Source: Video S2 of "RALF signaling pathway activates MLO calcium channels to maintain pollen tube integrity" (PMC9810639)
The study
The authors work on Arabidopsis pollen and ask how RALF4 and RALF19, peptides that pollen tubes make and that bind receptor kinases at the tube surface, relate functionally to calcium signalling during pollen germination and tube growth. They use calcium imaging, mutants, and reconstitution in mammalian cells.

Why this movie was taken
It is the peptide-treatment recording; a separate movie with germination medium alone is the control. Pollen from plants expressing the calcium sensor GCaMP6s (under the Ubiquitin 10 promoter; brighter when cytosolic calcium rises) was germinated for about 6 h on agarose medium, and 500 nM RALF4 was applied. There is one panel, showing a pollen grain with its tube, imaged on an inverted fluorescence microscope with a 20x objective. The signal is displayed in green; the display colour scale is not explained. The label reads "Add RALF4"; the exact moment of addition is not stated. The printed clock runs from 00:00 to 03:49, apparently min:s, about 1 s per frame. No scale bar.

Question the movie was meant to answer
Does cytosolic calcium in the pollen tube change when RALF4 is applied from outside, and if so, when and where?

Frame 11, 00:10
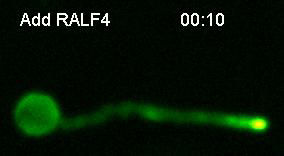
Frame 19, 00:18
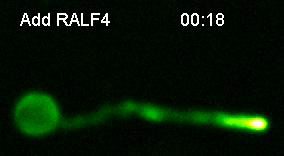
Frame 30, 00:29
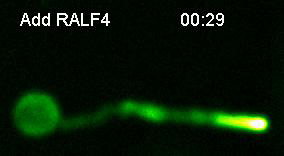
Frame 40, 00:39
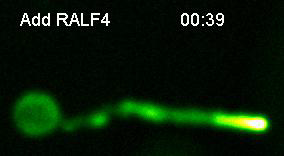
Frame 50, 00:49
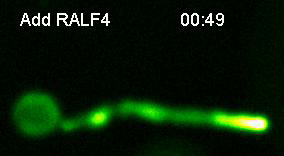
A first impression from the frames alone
Calcium rises at separate fixed sites in an order that skips stretches, instead of as a tip-to-grain wave. Seen: the apex rises first, then the subapical patch and the bend while the cytosol between bend and tip is dim. The mid-shank, which lies nearer the tip, fills later, and a compact basal patch appears from about 00:34 across a dim gap. Established: buffered calcium diffuses too slowly to jump these gaps. Inference: RALF4-responsive receptors, channels or store-release sites may be clustered along the shank, with different thresholds or delays. Peptide arriving unevenly is another possibility. The background predicts a change in calcium but not this patchwork.

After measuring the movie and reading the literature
RALF4 lights up separate calcium spots
In the one pollen tube filmed with the peptide RALF4, calcium rose first at the tip and then at separate fixed spots along the tube, four of which began at one edge, while the stretches between them stayed dark and filled later.

This is one pollen tube in one movie, and no test here can show the cause: that needs labelled peptide, channel imaging, a second pulse, or more tubes.

What is seen is clear. With RALF4, calcium rises at the tip at 3-4 s, behind it at 4-5 s, at the bend at about 10 s, at a second bend spot at 15-16 s, and, after a pause, at two spots near the grain at 36-40 s. Stretches between them fill later. At 20 s the bend is at 2.5 times rest, while the shank nearer the tip is still at 1.01. Six of seven early sites hold at every threshold; the seventh, x203, is weak. The two spots that were fitted stay in place. The first reader's observation is confirmed, with a correction: first onsets run roughly from tip to base, so 'stepwise, with gaps' fits better than 'instead of tip-to-grain'. Later rises break the order.

Four of the seven sites begin at one edge of the tube and centre within 15-20 s; the tip and subapical sites do not, and x203 barely does. Edge starts suggest a source near the membrane. But all four lie in the bent half of the tube, so geometry or gel contact may matter.

Resting brightness does not predict the earliest sites (r -0.03), though the correlation reaches 0.39 later and is high when the bright tip is included. Focus drifted and was reset at 64-66 s, after the key events, and inflates the peaks. The one medium control has no comparable shank spots, but it is dim and blurred.

Separate local calcium sources in this tube are likely. Why they are separate is untested. Clustered receptors and channels, or patches of RALF-binding wall (a RALF4-LRX8-pectin network is reviewed), are possible. Patchy peptide access is at least as likely: labelled RALF4 took from 50 s to 300 s to go from tip to whole tube in another study.

The source paper reports a sharp rise and plots only tip maxima. Its Fig. 1a RALF4 still shows a continuous filled stretch, which argues against the spots being general. Figs S2-S4 are COS7 traces. The nearest paper finds tip calcium falling with RALF4 and no subapical change. What remains new is the fixed-site pattern itself, in one tube.

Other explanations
1. Patchy peptide access (gel contact, partial embedding, mixing after the drop): about 40%, as likely as clustering or more. For: onsets run roughly tip to base; one-sided starts only in the bent part; blurred signals at right and bottom also begin at about 25-35 s. Against: a simple advancing front would not leave x180 dark for about 20 s after x152 lights; late sites to 180 s. Needs labelled peptide.
2. Internal tip-to-base signal triggering scattered sites (saltatory calcium, ROS or voltage): about 15%. For: ordered foci. Against: about 20 s pause before x98; late out-of-order sites.
3. Store release instead of entry: not separable here; edge starts favour entry, but cortical ER lies there too.
4. Sensor-rich or thicker cytoplasm: about 7%. Gap and focus have similar F0 (x180 56, x152 64) and early r is -0.03; later r up to 0.39 means it may shape amplitude.
5. Focus, drift, display scaling: under 3% for the onsets; explains the 64-66 s step and some widening.
6. Mechanical effect of addition or local wall damage: about 5%; absent in the single control S1, tube shape and tip position hold.

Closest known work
Nearest: PMC11591785 (passages read). Same: RALF4 added to Arabidopsis pollen tubes, calcium followed. Differs: 250 nM synthetic peptide, ratiometric YC3.60; tip calcium FALLS and subapical does not change; no shank spots in the passages read. Labelled RALF4 is at the tip periphery within 50 s and over the whole tube by 300 s. Left as new: separate fixed shank sites, their order, the late gaps, and edge starts at 4 of 7, in one tube.
PMC7178406 (passages read): poppy self-incompatibility protein raises shank calcium at about 8-13 min as a broad shift; no fixed spots in the passages read.
PMC11240277 (review, passages read): RALF4-LRX8-pectin reticulate wall pattern, RALF1-pectin-FER condensates; possible substrate, no calcium map.
PMC6158268 (passages read): ANXUR is tip-localised; fits tip onset, does not predict strong basal sites.
PMC7617832 (abstract passage only): localised calcium transients in fungal germlings under high calcium.

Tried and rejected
Single smooth wave (x180 flat at 20 s while x152 is 2.5x). Fully random order (first onsets run roughly tip to base). 'Every focus starts off-axis': rejected on checking, 4 of 7. x203 as a robust site: weak, lost at threshold 2.0. Resting sensor content as the cause of early sites (r -0.03), though later r reaches 0.39. Focus or illumination. Spliced or repeated frames. Moving organelle or plug (centres move 1-2 px). Strip width and baseline choice (onsets shift by 1 s at robust foci, up to 6 s at gap x118). Diffusion coefficient: not used, because defocus and a sustained source contaminate the spread. Ten literature searches, open papers only.

